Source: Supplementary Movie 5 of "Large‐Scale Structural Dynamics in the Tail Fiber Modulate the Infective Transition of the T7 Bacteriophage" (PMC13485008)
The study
T7 infects E. coli and carries six L-shaped tail fibers (trimers of gp17; a proximal and a distal section separated by a kink) joined to a tail tube. The authors study fiber structure and behaviour with atomic force microscopy (AFM), simulations and X-ray scattering.

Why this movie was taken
Other recordings used isolated fibers lying on a surface. Here purified tail tubes (gp8, gp11, gp12) were mixed with purified recombinant fibers (about 1:6) so that fibers are anchored at their N-terminal ends, closer to the native state. There are no capsids or cells. Complexes were adsorbed to coated mica and imaged by high-speed AFM in diluted PBS. Colour is height, not fluorescence: black is 0, white is 33 nm. Single panel; the printed clock runs from 0.0 to 74.8 s; scale bar 50 nm. Complexes can carry different numbers of fibers and rest on their side or upright; mainly distal fiber segments are visible. No structure is labelled in the frames. The image area shifts within its black border, possibly from drift correction (not stated).

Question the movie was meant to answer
How do fibers attached to a tail tube behave over time, if they change at all?

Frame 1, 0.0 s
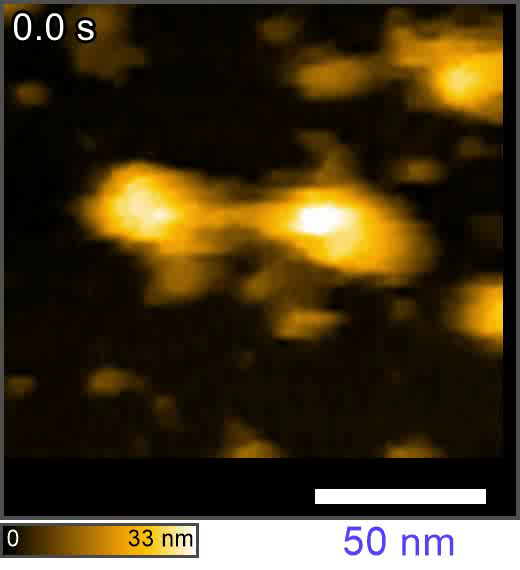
The T7 tail machine is reduced here to its core: a tail tube of gp8 (portal), gp11 (adaptor) and gp12 (nozzle), with gp17 fibers anchored by their N-termini between adaptor and nozzle. On a whole phage, as other work proposes, fibers can lie against the capsid or swing down, and the virion recognises lipopolysaccharide on E. coli. How they help the search is debated: fibers may walk by weak, reversible contacts, but single-virion tracking favoured a rolling phage whose fibers deploy once the tail has bound (PMC9569847). Without capsid or host, any movement here must come from thermal motion, flexibility at the anchor or kink, contacts with mica, or pushing by the AFM tip.

At the start, two tall protein bodies sit about 50 nm apart, joined by a lower bridge. Both stand roughly 31-33 nm high. A fiberless tail tube is about 29 nm long and 17.5 nm wide (PMC6702177), so each body is probably a tube standing upright, and the pair is more likely two joined complexes than one. Low, short lobes extend from their flanks and are candidates for distal fiber segments, though tip broadening hides the kink and the anchor. Separate low patches nearby may be unbound fibers or fragments. One frame cannot show which parts are mobile; lobes that shift while the tall bodies stay put would point to flexible fibers on fixed tubes.

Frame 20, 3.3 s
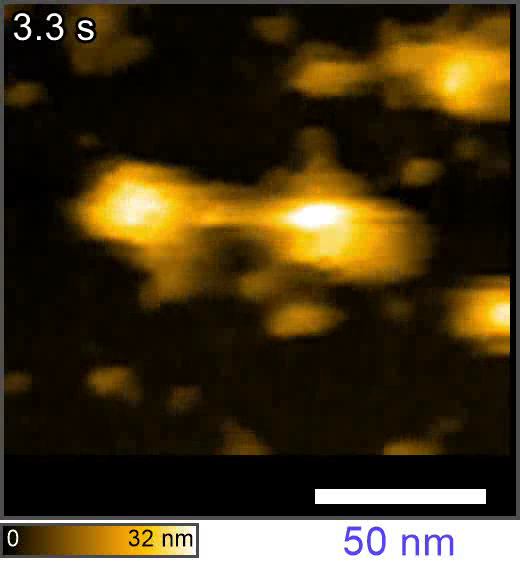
The complex keeps its core fixed while a lobe at its edge changes shape, which fits a flexible fiber on a stably adsorbed tail tube. Both tall bodies and the bridge between them persist for 3.3 s, so the mica is probably holding them and the bridge is not a momentary contact.

The low lobe above the taller body, a candidate distal fiber segment, starts bent and slanted; between about 1.8 and 2.3 s it becomes a straighter knob on a broader base and stays so. Its outer end barely travels, so it may be tethered to mica while the part nearer the tube shifts, though a second segment moving in beside it would look similar. The knob is about 6 nm tall, close to the 5 nm of an isolated fiber in the companion recordings.

On the outer flank of the same body, the edge is ragged, briefly forks near 1 s, then rounds again. These streaks follow single scan lines on one steep side and do not carry over to the next scan, so poor tip tracking explains them at least as well as moving protein. Neither change shows a fiber detaching or swinging widely.

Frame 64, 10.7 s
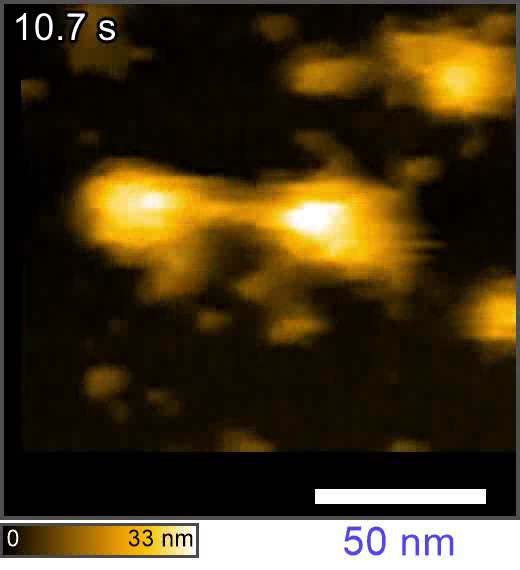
The fiber candidate above the taller body now looks like a flexible segment moving back and forth between two shapes. It is straight at 3.3 and 4.3 s, slanted with a hooked end from 5.4 to 7.4 s, straight again from 7.7 to 9.7 s, then hooked once more from 10.0 to 10.7 s. The outer end stays within about 3 nm while the part nearer the tube moves sideways by several nanometres, so bending about a weakly held distal end remains plausible. Repeated returns argue against progressive sticking to mica or one-way tip damage. Each shape lasts two seconds or more and the switch takes one to three scans, suggesting a small energy barrier that thermal motion could cross, though the tip could still help.

On the outer flank, a two-pronged edge at 4.3 s and streaks at 10.7 s last only single scans and report little about the protein there. Both tall bodies and their bridge persist, so the motion remains peripheral, with no clear detachment.

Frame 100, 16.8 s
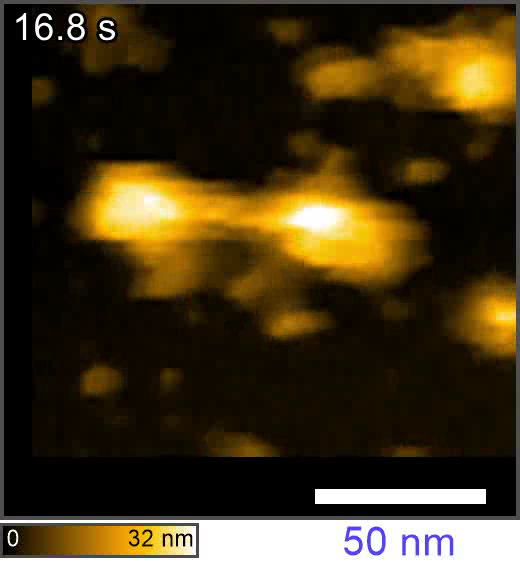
The fiber candidate above the taller body now swings at its outer end, which suggests a flexible segment pivoting near the tube. It is hooked until 11.2 s; within one 0.26 s scan it has released and leans the opposite way, its end displaced roughly 15 nm while its base stays put. It holds that lean until 13.3 s and is back on the bridge side by 13.5 s. The long-held distal contact has therefore let go, and the flips are faster than the imaging resolves, with dwells of seconds between them.

By 13.8 s a short stub remains at the base, with a separate low patch on the bridge side. The patch disappears at 14.6 s and again at 16.6 s, when the stub lengthens into a column, and returns in the next scan. That trade-off argues against a break: the patch is probably the distal end of the same fiber at a contact site, with the link between too mobile to image. A second fiber remains possible.

Both tall bodies and their bridge persist, so the core remains a stable anchor. Thermal bending probably drives the swing, though tip pushing remains possible.

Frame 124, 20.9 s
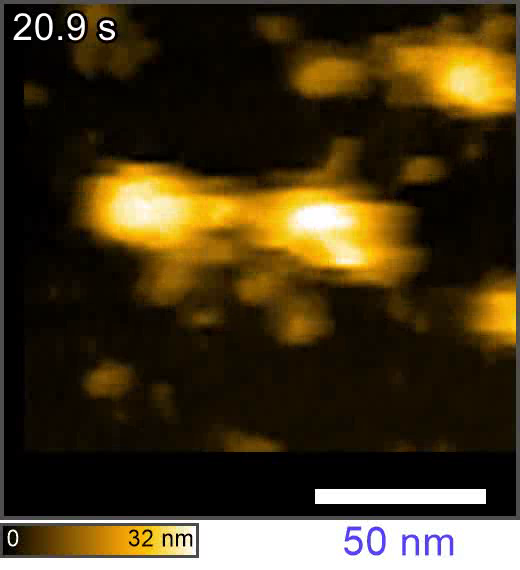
The fiber candidate beside the taller body keeps swinging on a stable base, which fits a tethered, flexible segment exploring a limited arc. The separate low patch rejoins the stub as a hook at 17.6-17.9 s and a curved column at 18.1 s. From 18.4 to 18.9 s a side arm reaches from the stub toward the bridge; by 19.1 s it is gone and the segment leans the opposite way, its end roughly 15 nm from the hooked position. It steepens by 20.2 s and still leans away, looking shorter, at 20.9 s. This weakens the idea of a break further: one fiber end visiting a brief mica contact explains the sequence best, though the side arm could be a second fiber.

At 20.9 s the taller body shows a second high ridge. Protein may have risen against the tube, or the tube tilted, but a single scan cannot separate these from poor tip tracking on its steep side. Both tall bodies and their bridge persist, so the anchor still holds.

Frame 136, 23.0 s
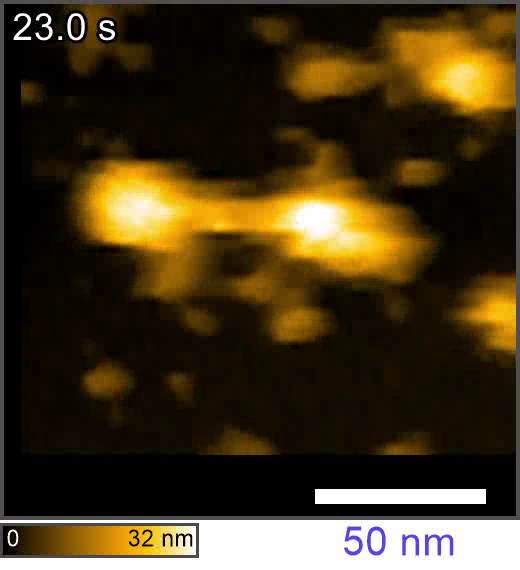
The fiber candidate above the taller body crosses its limited arc repeatedly within 2 s, as expected for a tethered, flexible segment that no single mica contact holds for long. It leans away from the bridge at 20.9 s, hooks toward it by 21.2 s, straightens, leans away again at 22.2 s, then bends back at 22.7 s and is hooked by 23.0 s. The outer end moves roughly 15-20 nm in about 0.3 s, so the swing itself may be faster than the imaging resolves. The base stays put while the outer part bends sharply, suggesting a hinge partway along the visible segment; whether it is the known kink is unclear. Thermal motion can explain these reversals, though each tip pass might nudge the fiber.

Beneath the bridge, low protein fills the gap at 20.9 s, is streaked at 21.2 s and clears by 21.4 s, leaving an open gap. A mobile segment may have crossed there, though a feature this brief could be a tip effect. The taller body's second ridge soon flattens into a shoulder, which favours a transient over lasting tube tilt. The core remains anchored.

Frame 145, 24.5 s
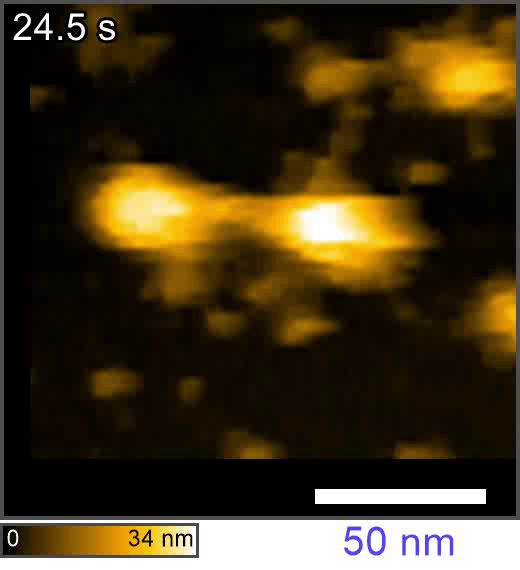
The fiber candidate above the taller body now reaches outward as well as swinging sideways, which suggests that its distal part can unfold from a bent to an extended shape. It is hooked toward the bridge at 23.0 s, but from 23.5 s low protein appears beyond the stub and runs out to a neighbouring protein patch. This outer part weakens at 24.0 s and is disconnected at 24.2 s. By 24.5 s it forms a thin, continuous column about 5 nm high, spanning the 25-30 nm from the body to the neighbour. That exceeds the roughly 17-20 nm seen before and the 20-odd nm of one arm of an isolated fiber in the companion recordings, so a single distal segment is not enough to fill it.

At the same time a low patch appears beside the neighbour, at 24.2 s, on mica that had been bare. A free fiber or fragment may have landed there and lined up with the tethered segment, or a fiber from the neighbour may have swung out; full extension of one fiber is the other reading. A short side arm at the base also leaves room for two fibers. The core stays anchored.

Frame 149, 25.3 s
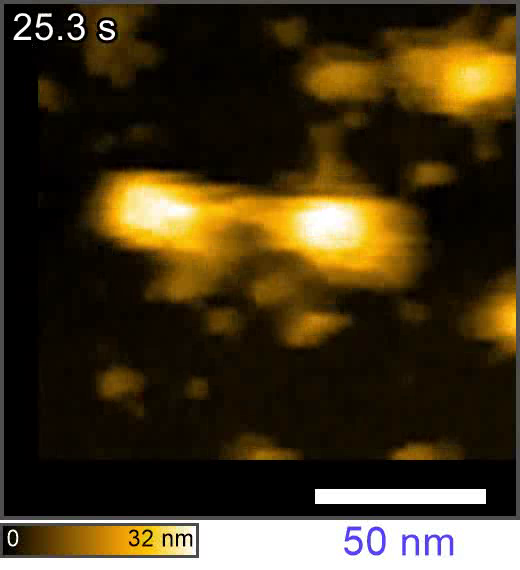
The fiber candidate above the taller body gives up its extended shape and re-forms as a straight, upright segment within a second, so extension looks as reversible as bending. The thin column seen at 24.5 s is gone by 24.8 s, leaving a short, broad stub that lasts through 25.0 s; by 25.3 s a slender column about 20 nm long stands on the same base. The outer part was probably folded back or moving too fast to image in between. The newly arrived low patch stays beside the neighbour throughout, even next to the re-formed column, so it is probably a separate fragment or fiber now bound to mica. My earlier 25-30 nm length therefore probably included that patch. The side arm has merged into the base, leaving open whether one or two fibers sit here.

Beneath the bridge, low protein fills the gap from 24.8 s, raising it from about 5 to nearly 10 nm, and is still there at 25.3 s, unlike the two-scan filling at 20.9 s. A flexible segment has probably moved under or alongside the link. The tall bodies and bridge remain anchored.

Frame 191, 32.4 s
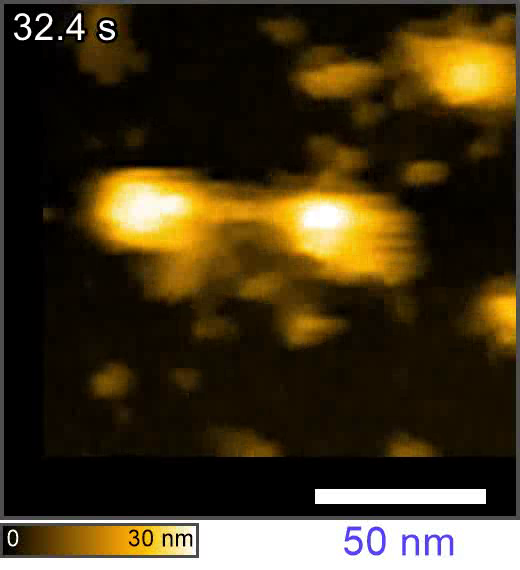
The fiber candidate above the taller body makes one more full reach and then settles into a long pause. At 25.5 s, a single scan, it stands as a column about 26 nm long that touches the neighbouring protein beyond the low patch; by 25.8 s it is a short segment again. From 26 s to 32.4 s it keeps a shorter, slanted, two-knobbed form whose tip drifts by only a few nanometres, as if several weak mica contacts hold it. The two knobs, clearest at 32.4 s, could be one bent segment or two fibers sharing the site.

Low protein stays beneath the bridge, about 10-12 nm high, until 28.5 s, then drops away in steps and leaves a shallower filling. It came and went while both bodies stayed put, so a flexible segment visiting the gap is more likely than a change in the tubes.

The broad lobe beneath the other body moves less than half a nanometre relative to mica, so the surface probably restrains it. Mobility therefore seems to differ between sites on the pair, although tip pushing may contribute. Ragged prongs on the outer flank differ in every scan and cannot be read as particular protein shapes.

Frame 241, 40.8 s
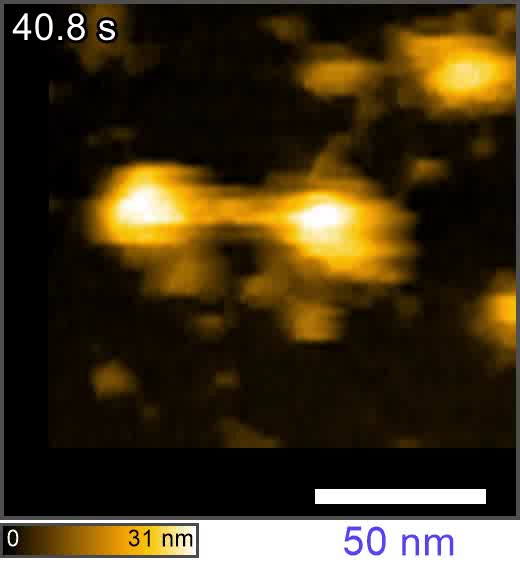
The complex shows no sign of running down after 40 s: the fiber candidate above the taller body ends its pause and switches sides again on a nearly fixed base. It is still slanted and two-knobbed at 33.7 s. At 34.5 s it swings away from the bridge, and at 34.7 s a thin, angled strand reaches the low patch beside the neighbour; by 35.2 s it is bent toward the bridge again. It stays on that side, with a separate knob at 36.5 s, until 38.3 s, flips within one scan, and leans away from 38.5 to 40.8 s. Faint, low protein runs from its tip to the patch at 39.3 s and again at 40.8 s. These links recur but last only a scan or so, as if the fiber end briefly touches the patch, which could itself supply the outer part.

Beneath the same body, a low patch changes from a wedge to a block and looks more continuous with the core from 39.6 s. It may be another distal segment, although nearby protein could fill the space.

The gap beneath the bridge is open again from 32.7 s, so the low protein there has left. The bridge stays continuous and the core anchored.

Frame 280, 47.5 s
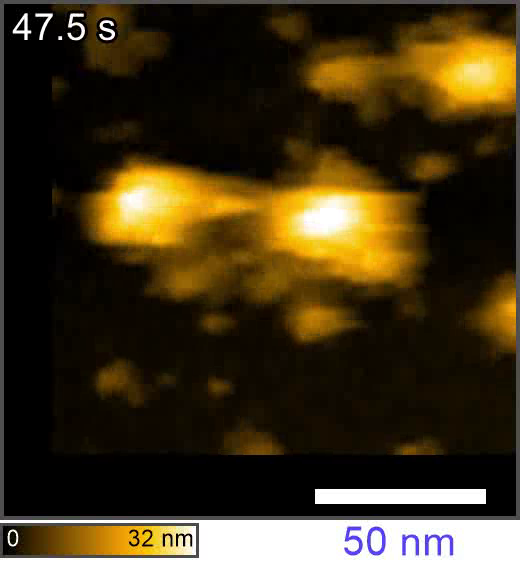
The link between the two tall bodies is now changing along with the fibers, which suggests that it contains flexible or loosely held protein. Through 44.4 s the bridge is continuous above an open gap about 3 nm high. At 44.7 s, in one scan, low protein fills that gap to nearly 8 nm, and it stays through 47.5 s. The bridge's ridge is a little lower over the same seconds and dips repeatedly at its lowest point to about 14 nm without parting. Part of the link may have dropped or slid sideways onto mica, or a nearby distal segment may have moved in. The bodies keep their spacing, so each probably has its own hold on the surface.

The fiber candidate above the taller body stands upright at 41.9 s and leans away from the bridge from 42.6 to 44.2 s. At 45.2 s a stub remains with a separate patch toward the bridge; they join as a hook at 46.2 s and separate again by 47.5 s, repeating the earlier pattern of a mobile segment revisiting one contact site. It changes sides at nearly the moment the gap fills, which may be coincidence.

The low patch beneath this body looks separate from the core again, weakening my idea that it is linked there.

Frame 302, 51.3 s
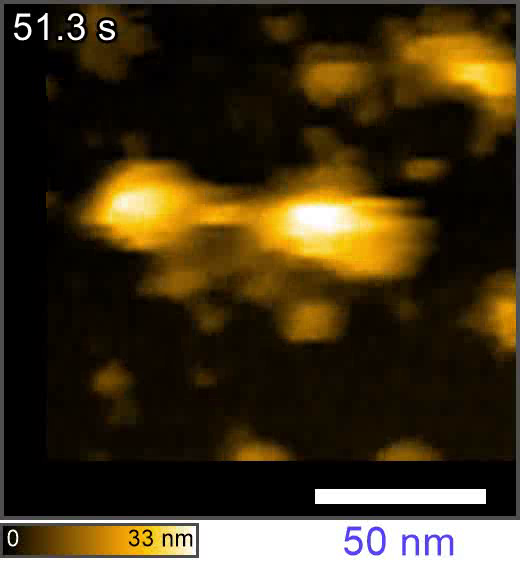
The fiber candidate above the taller body now keeps to the bridge side instead of sweeping its arc, as if its distal part has weaker freedom or a nearby contact. The patch and stub seen at 47.5 s become an upright column at 48.0 s and a bent segment from 48.2 s. Through 51.3 s the outer end wanders over about 8 nm, between nearly upright and hooked toward the bridge, without crossing to the far side. Weak mica contacts that slip could produce this, though excursions shorter than a scan would be missed.

Low protein still fills the gap beneath the bridge, so that change has lasted several seconds. The bridge stays continuous while its ridge dips and recovers, so nothing here marks the start of separation.

At the field edge, a neighbouring complex changes abruptly: between 51.1 and 51.3 s its near flank falls from about 16 to 8 nm, leaving a slanted ridge with a low arm. It may have tilted or rearranged its own fibers, or lost protein; one view cannot show whether this lasts.

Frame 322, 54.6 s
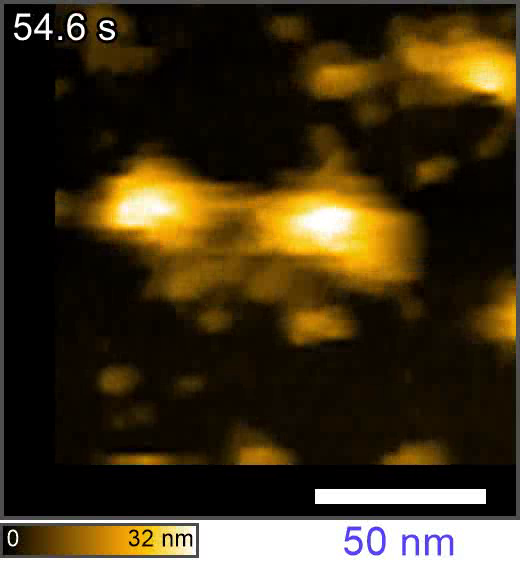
The fiber candidate above the taller body makes one brief escape and then pauses near a single contact. At 51.6 s, for one scan, it lies over on the side away from the bridge, its end about 13 nm from the position just before; by 51.8 s it is back. After that it alternates between hooked and straighter forms, hooked at 52.3 s and upright by 52.8-53.3 s, with a brief side arm at 54.1-54.4 s, yet its outer end stays within about 3 nm. Several weak mica contacts could hold the tip while thermal motion bends the part nearer the tube. The return after a full swing suggests that this site is favoured, not merely where the fiber happened to stop.

The bridge's ridge dips at 51.6 s and reaches its lowest point so far, about 11 nm, at 54.4 s; by 54.6 s low protein beneath it is higher around a shallow pocket. Loosely held protein or a nearby fiber has probably shifted alongside the link.

The neighbouring complex keeps its slanted ridge and low arm, so that rearrangement was more than a single-scan fluctuation; the arm may be one of its own fibers.

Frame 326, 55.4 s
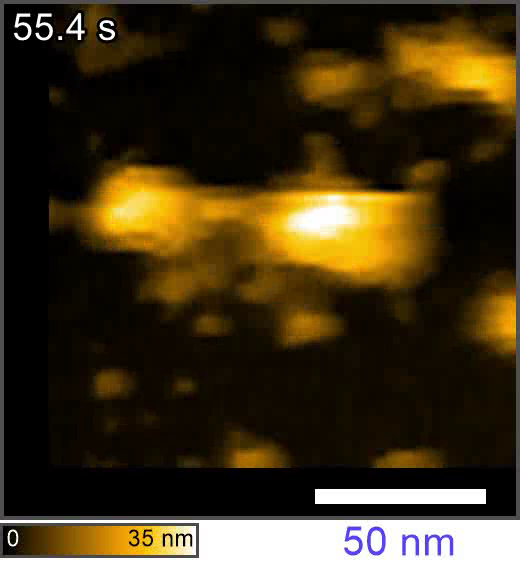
The complex is quiet over these four scans, with the fiber candidate above the taller body still held. It loses its slight lean toward the bridge by 54.9 s and stands upright through 55.4 s with its tip almost in place. This extends the dwell inferred earlier and fits several weak mica contacts holding its distal end.

The taller body's outer flank looks completely different in each scan: two streaked prongs at 54.9 s, a fuller edge at 55.1 s and a broad, blunt shelf at 55.4 s. Fiber segments moving faster than one scan could do this, but the features run along scan lines on the side where other protein on this mica also smears, so poor tip tracking is the safer reading. The fiber, by contrast, keeps its shape from scan to scan.

The other body looks a nanometre or two lower at 55.1 s than at 54.6 s, which is within its ordinary scatter, so a tilt is not established. The bridge's ridge recovers from its dip, and low protein remains beneath it. Nothing here marks a change in how the pair is anchored.

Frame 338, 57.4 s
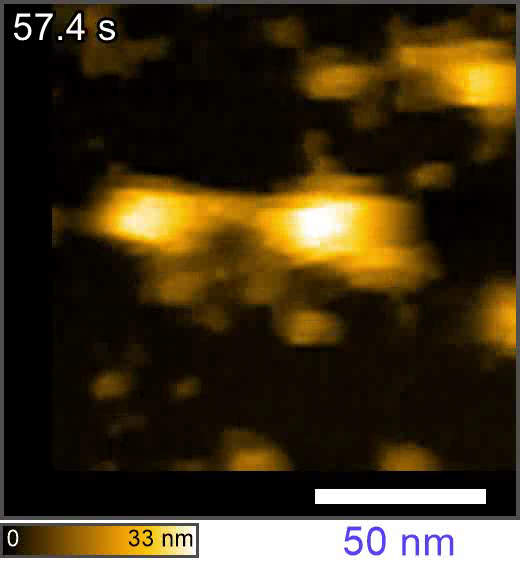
The pair stays anchored and the fiber candidate above the taller body remains held, so the pause now extends over about five seconds. The fiber looks slightly shorter at 56.7 s, then stands out again with a slight bend toward the bridge, its tip within about 3 nm of where it was. Its longer-lived contact therefore probably still holds, even though the base keeps flexing.

The other body shifts its high part about 2 nm away from the taller body from 55.6 s, relative to patches on the mica, and moves back by 57.4 s. Its base and the lobe beneath it do not follow, so the upright tube may have leaned and recovered, or protein on its side rearranged. This is small, but unlike the flank streaks it persists over several successive scans.

The taller body's outer flank changes from streaks to slopes to a lower lobe from one scan to the next and cannot be followed as a single segment. The bridge's ridge varies without parting, and low protein still fills the gap beneath it, consistent with flexible material there.

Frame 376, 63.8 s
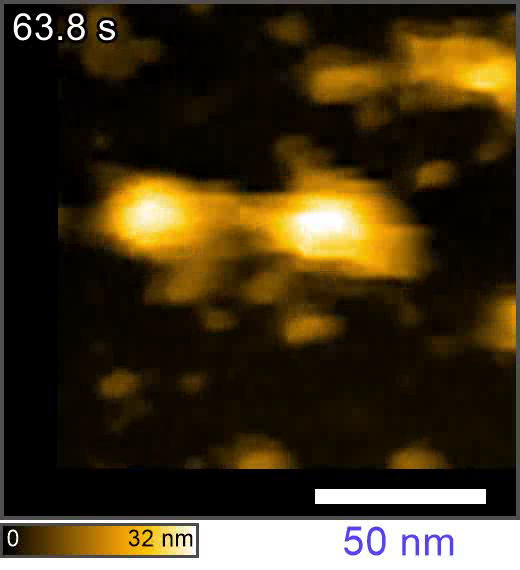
The fiber candidate above the taller body is switching between postures again, and its base has moved too, so the pause has ended. At 57.7-58.0 s the stem shifts about 5 nm toward the bridge and the outer end goes about 8 nm the same way, where it stays to 60.0 s. It stands upright on the shifted stem from 60.2 to 61.0 s. Then it moves fast: a faint arm leans away from the bridge at 61.3-61.8 s, only a stub shows at 62.0 s, an arm points toward the bridge at 62.3 s and away again at 62.5 s. A slender upright segment is back at 62.8-63.1 s and is hooked toward the bridge at 63.8 s. The fiber stayed tethered throughout. Weak mica contacts that release and re-form would allow this, with thermal motion or the tip driving it; the stem shift means that the tethered part is not rigidly fixed either, or that a second fiber has taken over the site.

Low protein still fills the gap beneath the bridge, about 8 nm high, while the bridge's ridge varies without parting. Both tall bodies keep their places, so the core stays anchored.

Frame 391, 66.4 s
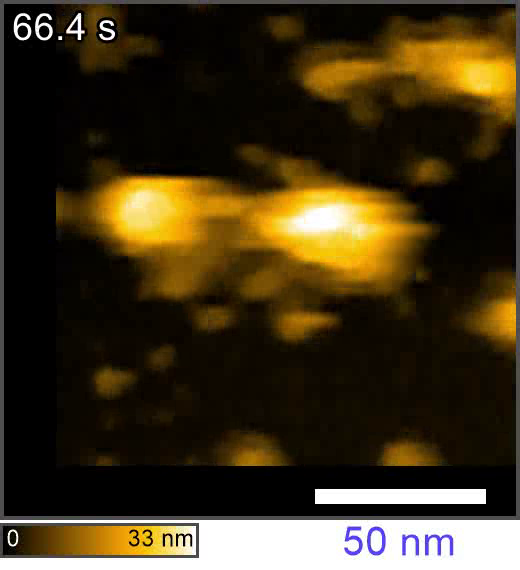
The fiber candidate above the taller body now works from a base nearer the bridge and leans farther over it. At 64.1 s the stem shifts again, to about 10 nm from where it stood through most of the recording. From there the fiber slants over the bridge at 64.3 s, is short and curled back at 64.6-65.1 s, shows low arms on both sides in one scan at 65.4 s, stands steep with a knob at 65.6-65.9 s, and leans over again by 66.1 s. By 66.4 s it is a low, oblique arm with its tip roughly 12 nm farther toward the other body than at 63.8 s. The arm narrows partway along, perhaps at a flexible joint or where a mobile stretch images poorly. A fiber sliding its lower part along the tube, or a neighbouring fiber becoming the visible one, would both explain the shift; six docking sites ring the tube. The return to a steep posture argues against simple one-way pushing by the tip.

Low protein in the gap beneath the bridge rises to about 10 nm from 64 to 66 s, in the same seconds. Both bodies hold their spacing, so the core stays anchored.

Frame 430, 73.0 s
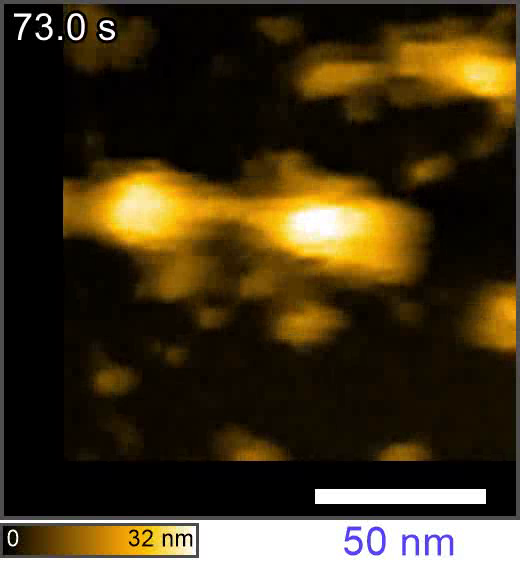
The fiber candidate above the taller body has changed its preferred posture: it lies over the bridge in most scans from 66.1 to about 72 s, on a base still shifted about 10 nm toward the bridge. It rises briefly at 67.4 s, again at 70.7-71.0 s, and returns to the same lean within a scan or two each time. Such returns to one place suggest a new weak contact, on mica or on the bridge itself, that holds for seconds while thermal motion or the tip occasionally lifts the arm free. From 71.7 s it steepens into a bent segment with a distal knob, and by 73.0 s it is a short, broad block with a low side lobe toward the bridge, its tip about 10 nm back from the lean. The distal section has probably folded against its base, though two fibers side by side would look similar.

Low protein beneath the bridge thins toward 73.0 s and leaves a clearer pocket, while the bridge stays continuous. The lobe under the other body keeps its place, supporting restraint by mica there. The core remains anchored.

